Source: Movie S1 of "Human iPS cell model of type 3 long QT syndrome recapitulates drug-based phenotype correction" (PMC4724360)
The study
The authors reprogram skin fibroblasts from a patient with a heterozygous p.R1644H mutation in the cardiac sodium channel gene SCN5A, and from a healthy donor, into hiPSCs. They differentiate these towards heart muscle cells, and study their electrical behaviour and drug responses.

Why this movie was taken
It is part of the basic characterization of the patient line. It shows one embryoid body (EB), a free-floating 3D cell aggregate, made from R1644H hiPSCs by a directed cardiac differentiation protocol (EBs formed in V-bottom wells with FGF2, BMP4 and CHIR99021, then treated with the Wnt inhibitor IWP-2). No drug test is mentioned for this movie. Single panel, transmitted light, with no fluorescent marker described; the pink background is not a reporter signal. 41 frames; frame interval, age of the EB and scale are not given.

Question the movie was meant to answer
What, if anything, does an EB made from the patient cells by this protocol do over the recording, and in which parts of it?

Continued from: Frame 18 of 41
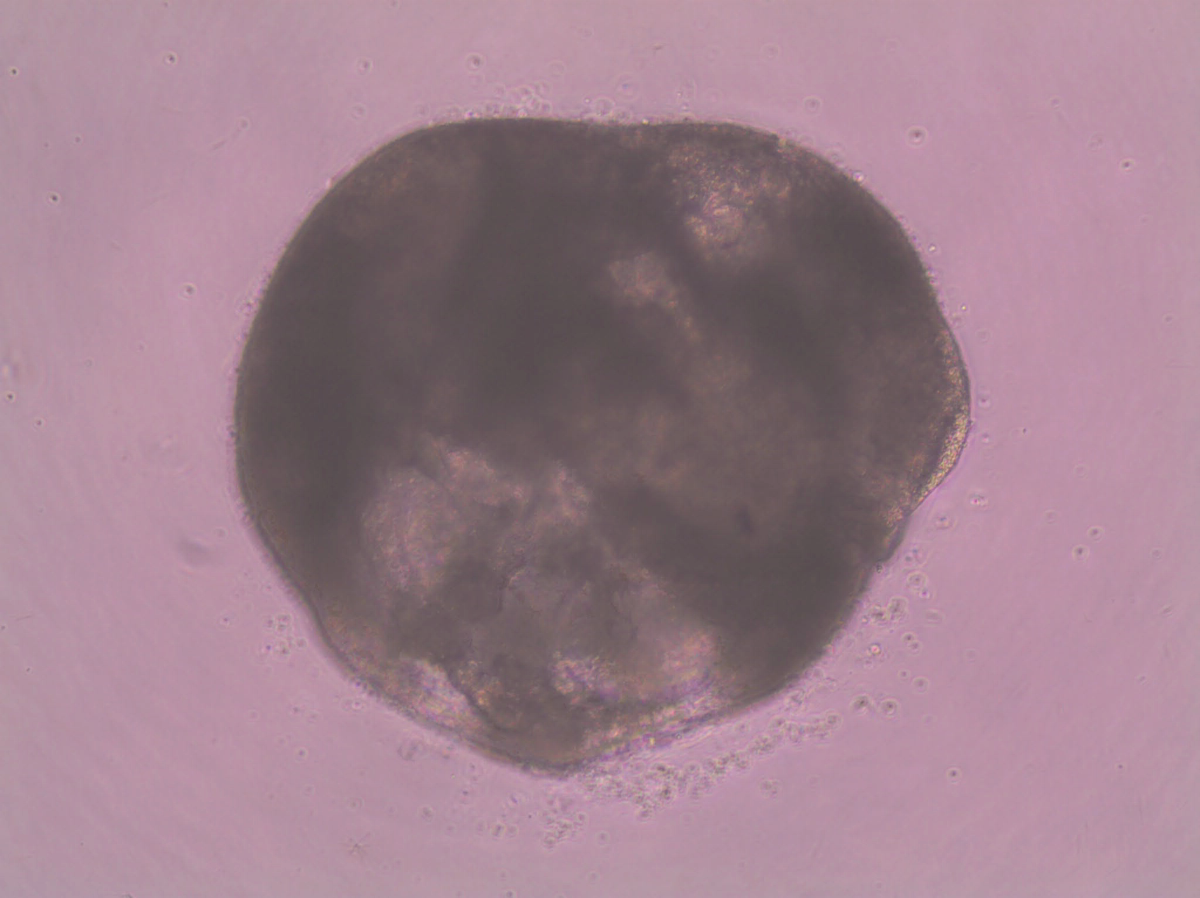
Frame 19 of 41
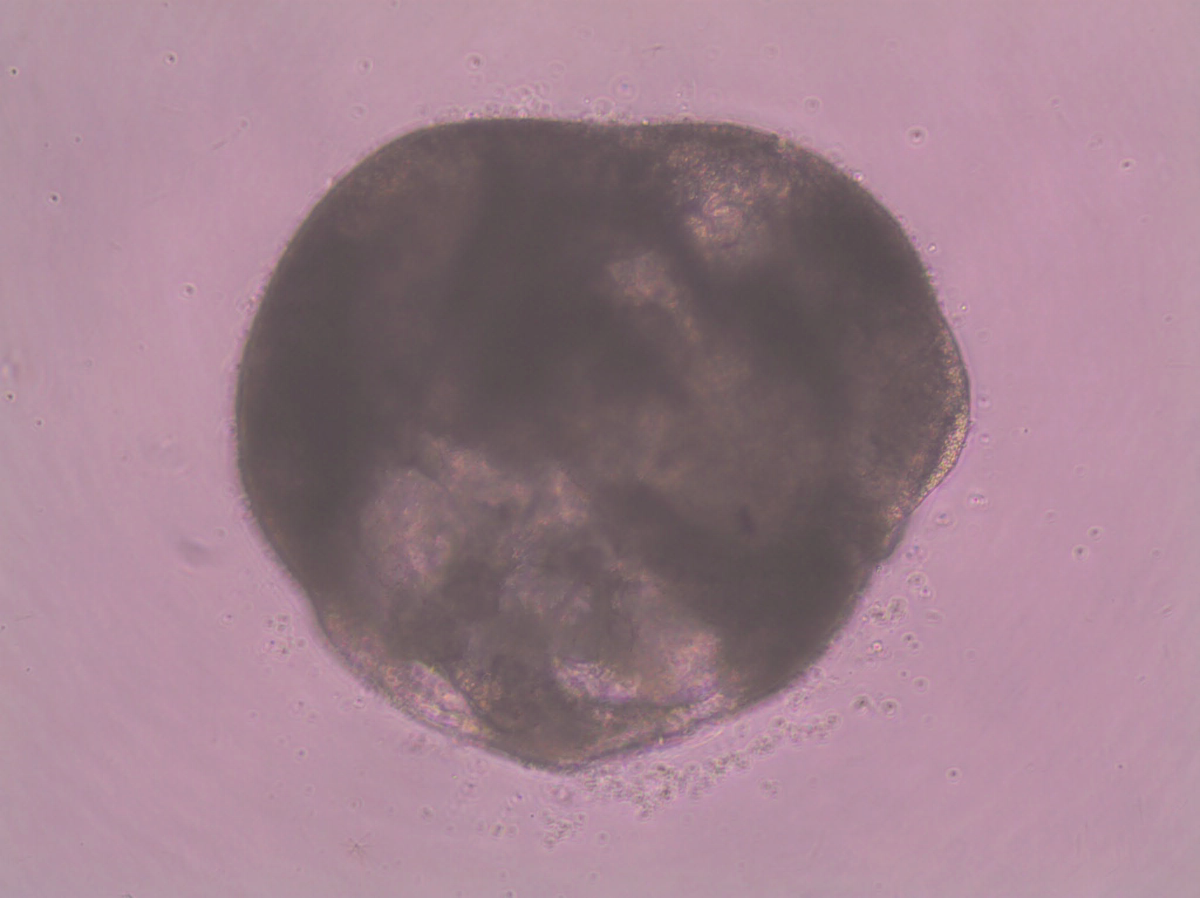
The lower lobe is well into relaxation from its second beat, further along than it was one frame after the first contracted shape. The notched flank has already lost more than half of its outward bulge, the larger pocket has regained its length and moved most of the way back, the dense tissue between the two lower pockets has shifted back and the tip has retreated. The gap near the lower flank is still open but narrowing.

Probably calcium is falling and cross-bridges are detaching in much of the coupled muscle, with the stretched surroundings springing back. The difference from frame 9 need not mean a shorter contraction: frame 18 caught the lobe sharper and more fully deformed than frame 8 did, so these frames probably sample the same movement slightly later in its course. The gap closing last could reflect slower passive tissue or cells that relax later.

The upper patch now shifts opposite to its early movement, together with the lobe, so this later part may be transmitted pull even though its first movement came before the lobe's. The loose cells stay put. Nothing here measures repolarization.

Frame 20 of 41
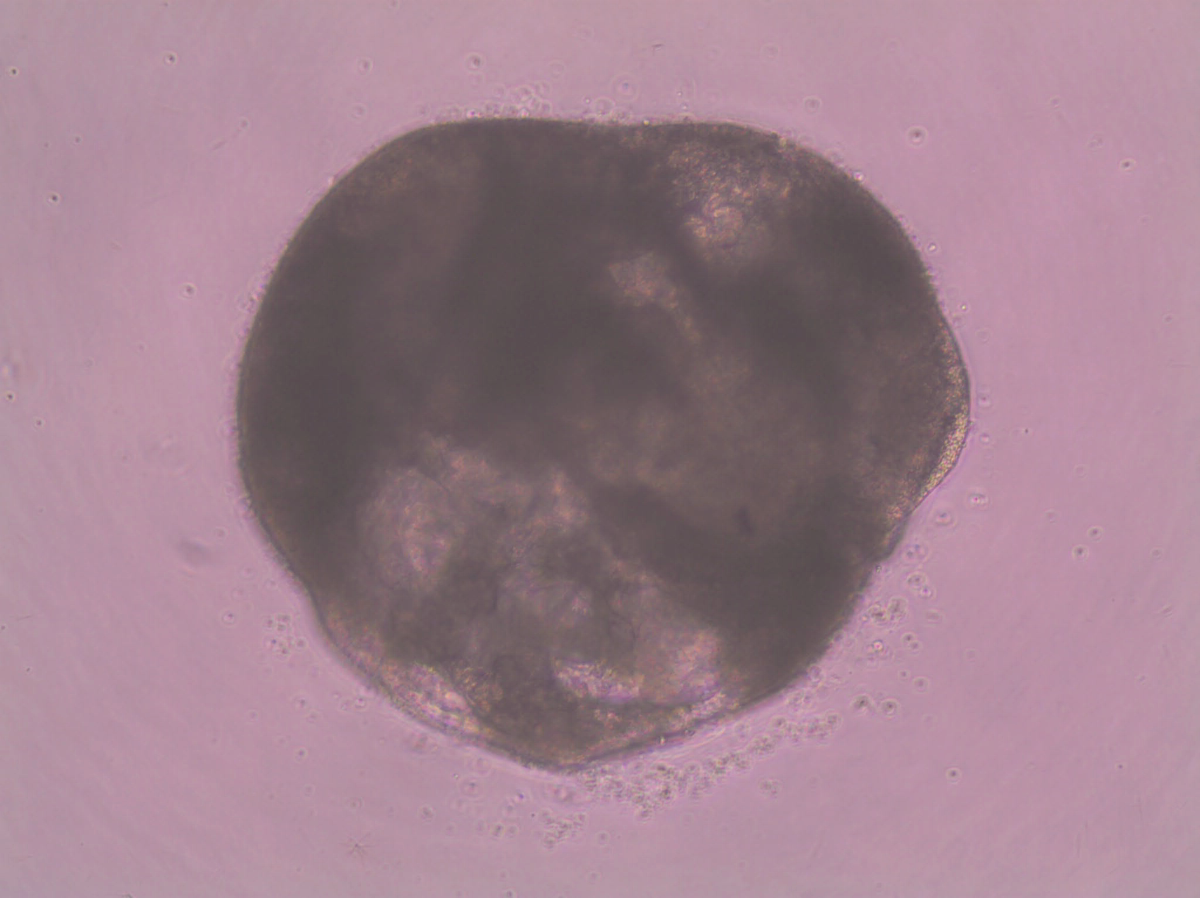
The lower lobe is nearing the end of its second relaxation. The flank notch has deepened again as the edge above it finishes drawing inward, the clear gap near the lower flank has filled with granular tissue, and the larger pocket has come almost back to its resting place. The tip moves little.

In both beats the larger pocket regains its length while the gap is still open, so the lobe does not release all at once. The flank, however, recovered largely together with the pocket this time, whereas after the first beat it held its bulge a frame longer. That difference is about what sampling the same movement at a slightly different moment would give, so a fixed delay between pocket and flank is not shown. Cardiomyocytes releasing tension at slightly different times, or tissues of unequal stiffness, could explain why the gap closes last.

At frame resolution both beats relax on the same schedule, so calcium removal and cross-bridge release probably proceed similarly. The upper patch and the opposite flank are also back near rest.

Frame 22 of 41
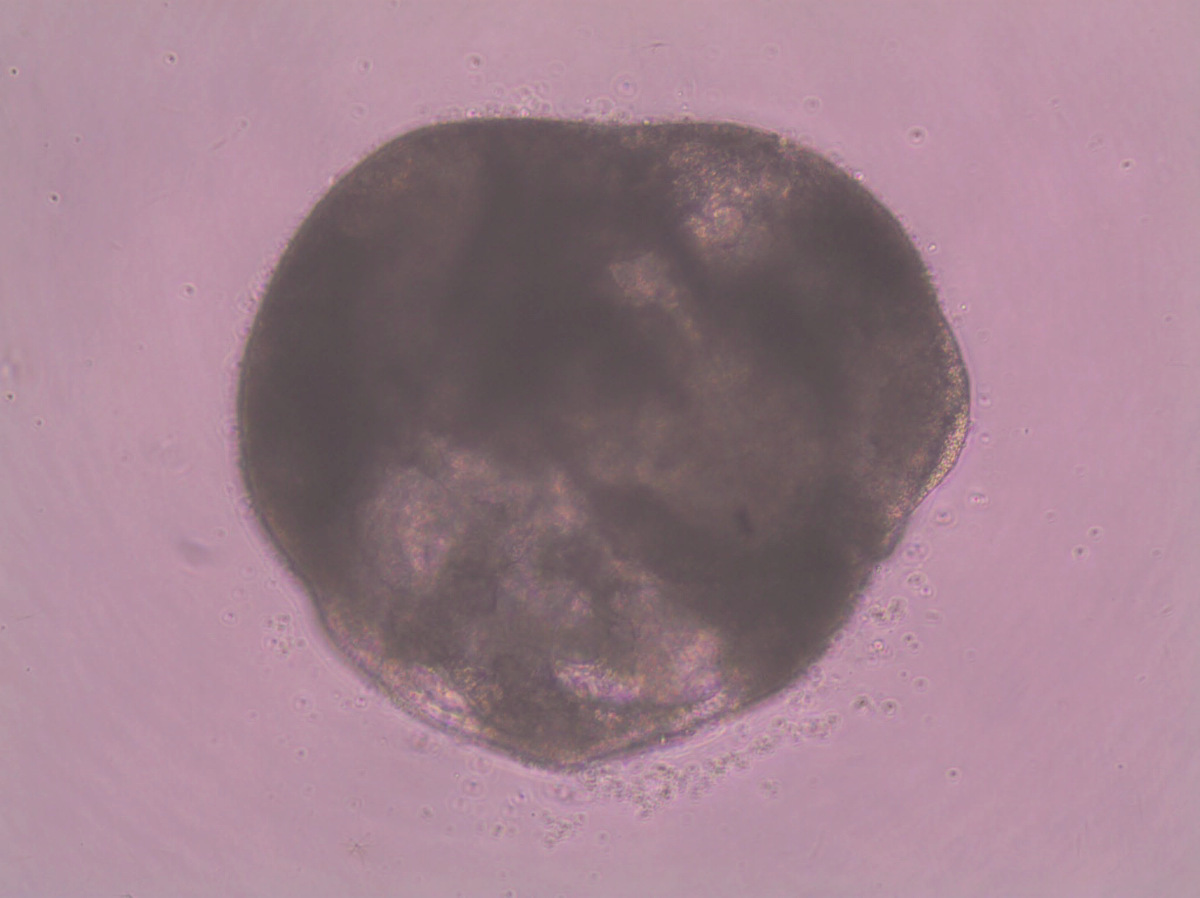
The lower lobe has come back to mechanical rest after its second beat. The larger pocket near the lower edge, the granular tissue filling the former gap, the blunt tip and the flank notch all hold their frame 20 shapes through frames 21 and 22, with any residual settling no larger than frame-to-frame variation. The upper light patches and outer surface are also still.

Relaxation was therefore essentially complete about two frames after the contracted shape appeared, as in the first beat. The cardiomyocytes have probably lowered cytosolic calcium enough to release most cross-bridges, and the passive tissue has returned to the same resting shape, so neither beat left a lasting deformation. No extra twitch has followed so far. If a steady pacemaker-like source drives the lobe, the next contraction should come near frame 28; an early or late one would argue against a regular rhythm.

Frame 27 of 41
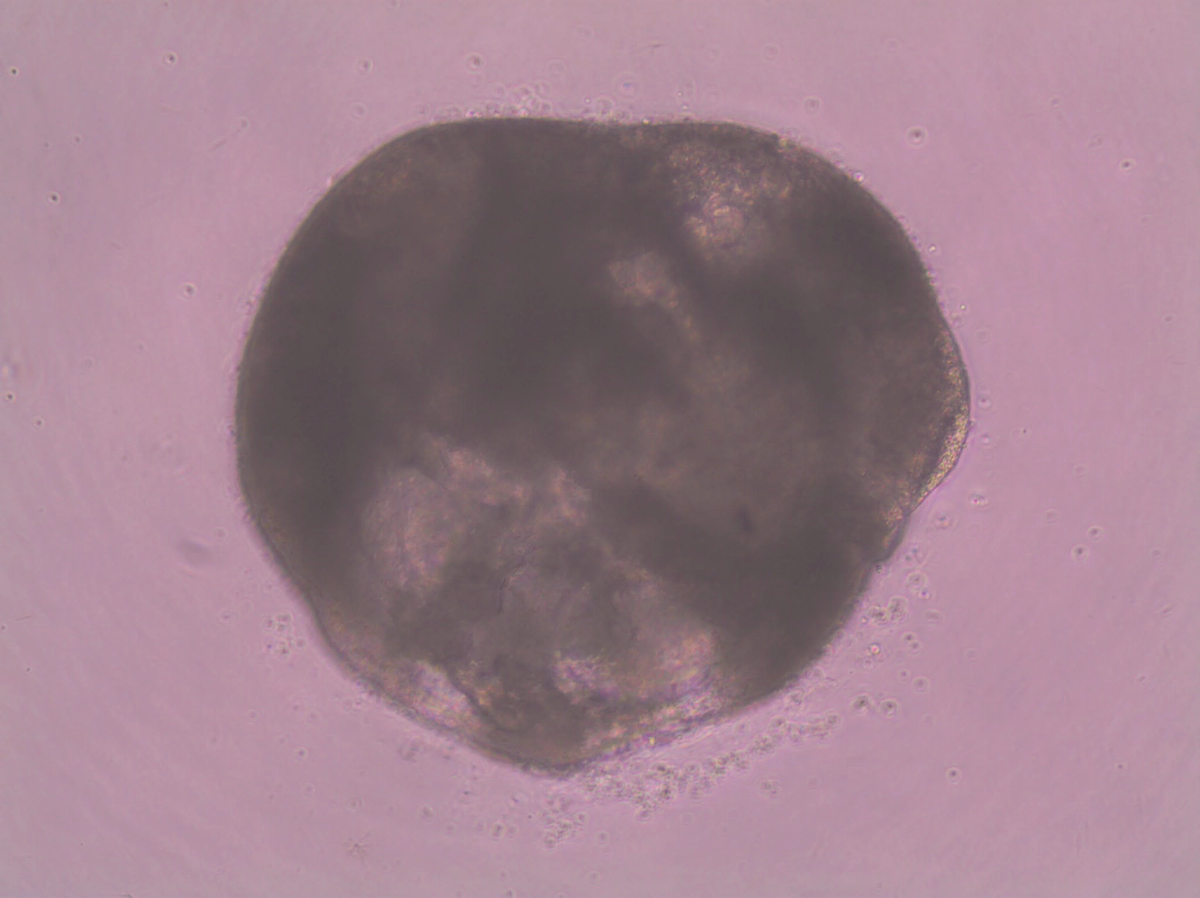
The embryoid body beats a third time, close to when a steady pacemaker-like source would predict, and again the opposite flank leads. In frame 26 the light pocket on that flank and the upper light patch shift, while the lower lobe shows at most a trace of movement. By frame 27 the lobe has contracted: the larger pocket has shortened, the sharp-edged gap near the lower flank has reopened, the flank notch has flattened as that flank bulges outward, and the tip is pushed out. The loose cells stay put, ruling out drift.

The lobe contractions are now ten and nine frames apart. A one-frame difference is within what frame sampling alone can produce, so the rhythm looks close to regular, although two intervals cannot exclude small variation. Three beats with the same lead argue that one source drives both regions, probably with excitation spreading through coupled cardiomyocytes from the opposite side to the lobe. The lag of about one frame could include conduction and the time each tissue takes to shorten visibly.

Neither repolarization nor sodium current can be read from this rhythm.

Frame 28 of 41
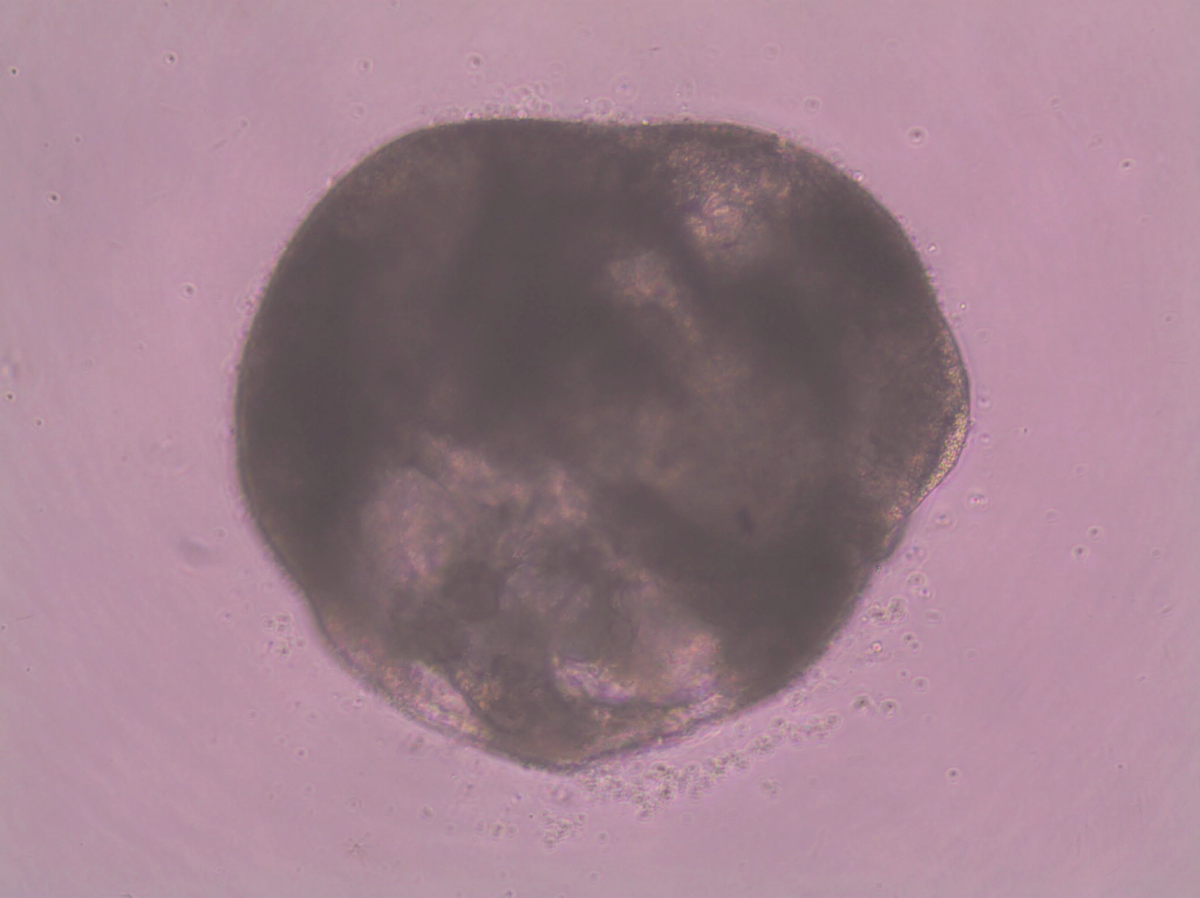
The third beat of the lower lobe is partly released. The larger pocket near the lower edge regains its length and a clear lower margin, the dense tissue between the two lower pockets shifts back and the tip retreats, yet the notched flank keeps more than half of its bulge. The gap near the lower flank is still open, with a sharp inner border. The lobe is thus between its states in frames 9 and 19: less contracted than the former, less relaxed than the latter.

That intermediate position suggests one repeated movement caught at slightly different moments, rather than beats that differ in strength. Part of the lobe is probably still shortened or held under cross-bridge tension while other parts, where calcium has fallen sooner or tissue is more compliant, already move back. Slight activation delays or unequal stiffness could explain this. The upper outline and loose cells stay put, so force acts mainly within the lobe, although the opposite flank moved first in this beat too.

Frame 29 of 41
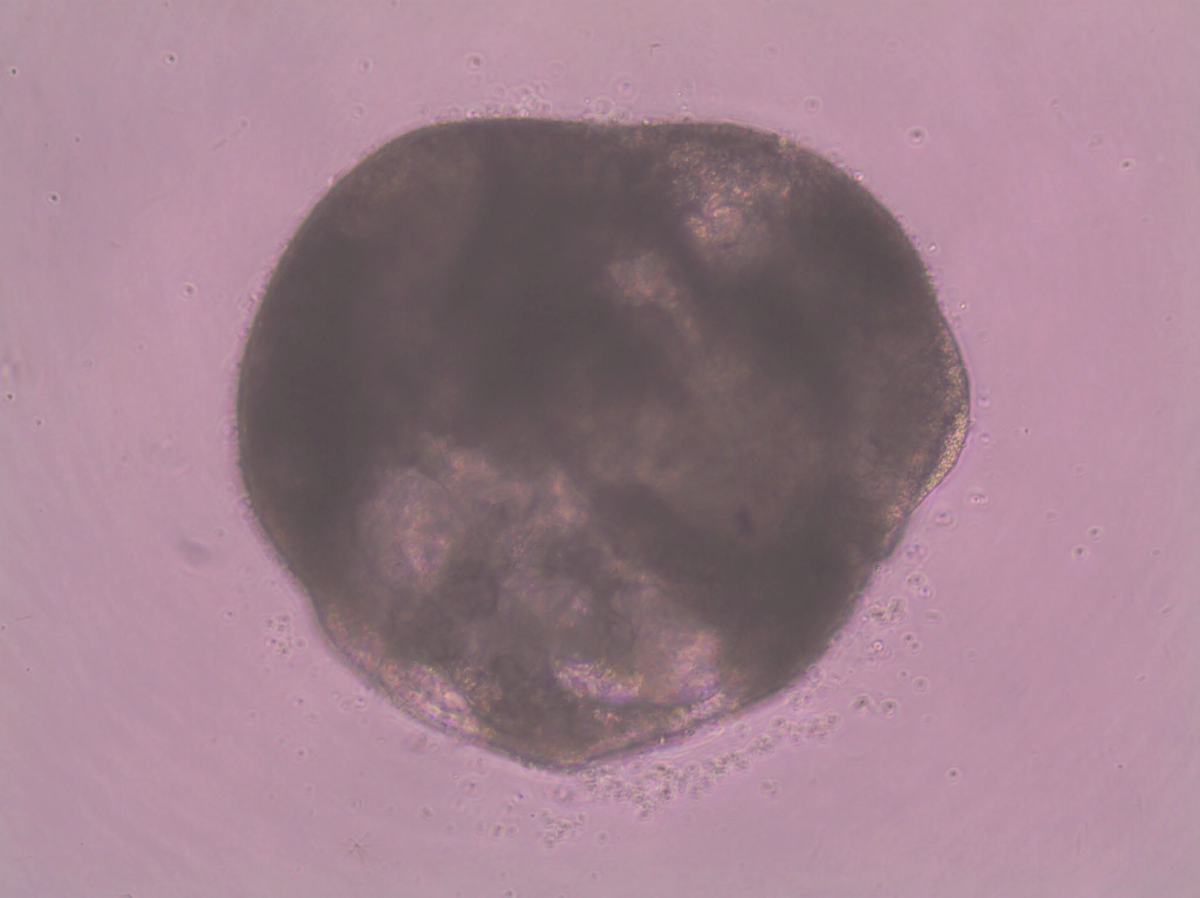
The lower lobe is now clearly relaxing from its third beat. The gap near the lower flank, sharp-edged in frame 28, has narrowed and largely filled with granular tissue, the flank edge above it has drawn inward so that the notch is back, and the light tissue deeper in the lobe has become rounder and better defined. The tip and upper outline barely move, and the loose cells stay put.

Probably cytosolic calcium is falling and cross-bridges are detaching, while compliant tissue springs back. In all three beats the gap has closed by the second frame after the contracted shape appeared, so the tension still held in frame 28 was brief, not a prolonged contraction. The flank's timing varied more, recovering partly in the preceding frame in the second and third beats but not in the first, as expected if the frames sample each beat at a slightly different moment. Whether the gap closes last because of later-relaxing cardiomyocytes or slower passive tissue remains unresolved.

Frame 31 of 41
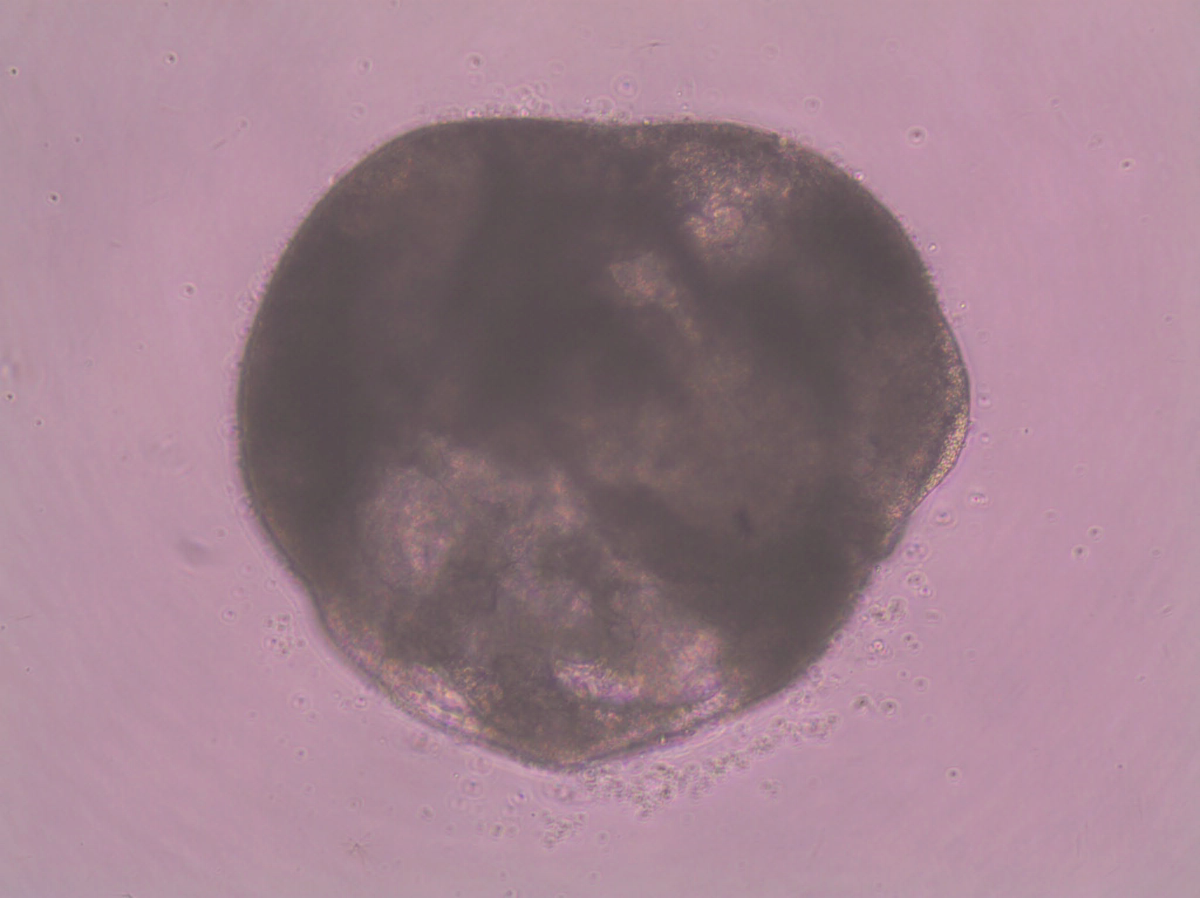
The lower lobe has essentially finished relaxing from its third beat and is back at mechanical rest. The larger pocket near the lower edge, the granular tissue filling the former gap, the blunt tip and the flank notch keep their frame 29 shapes through frames 30 and 31. The flank above the notch may still draw inward very slightly, as it seemed to after the first beat, but the shift is barely above frame-to-frame variation. It would fit slow viscoelastic settling of passive tissue after most cross-bridges have detached.

The lobe therefore returns to the same resting shape after each of three beats, with no sign so far of residual tension or an early extra twitch. Cardiomyocyte calcium is probably low again, while any pacemaker-like depolarization toward the next beat would be invisible here. If the rhythm holds, the next contraction should come around frame 36 or 37.

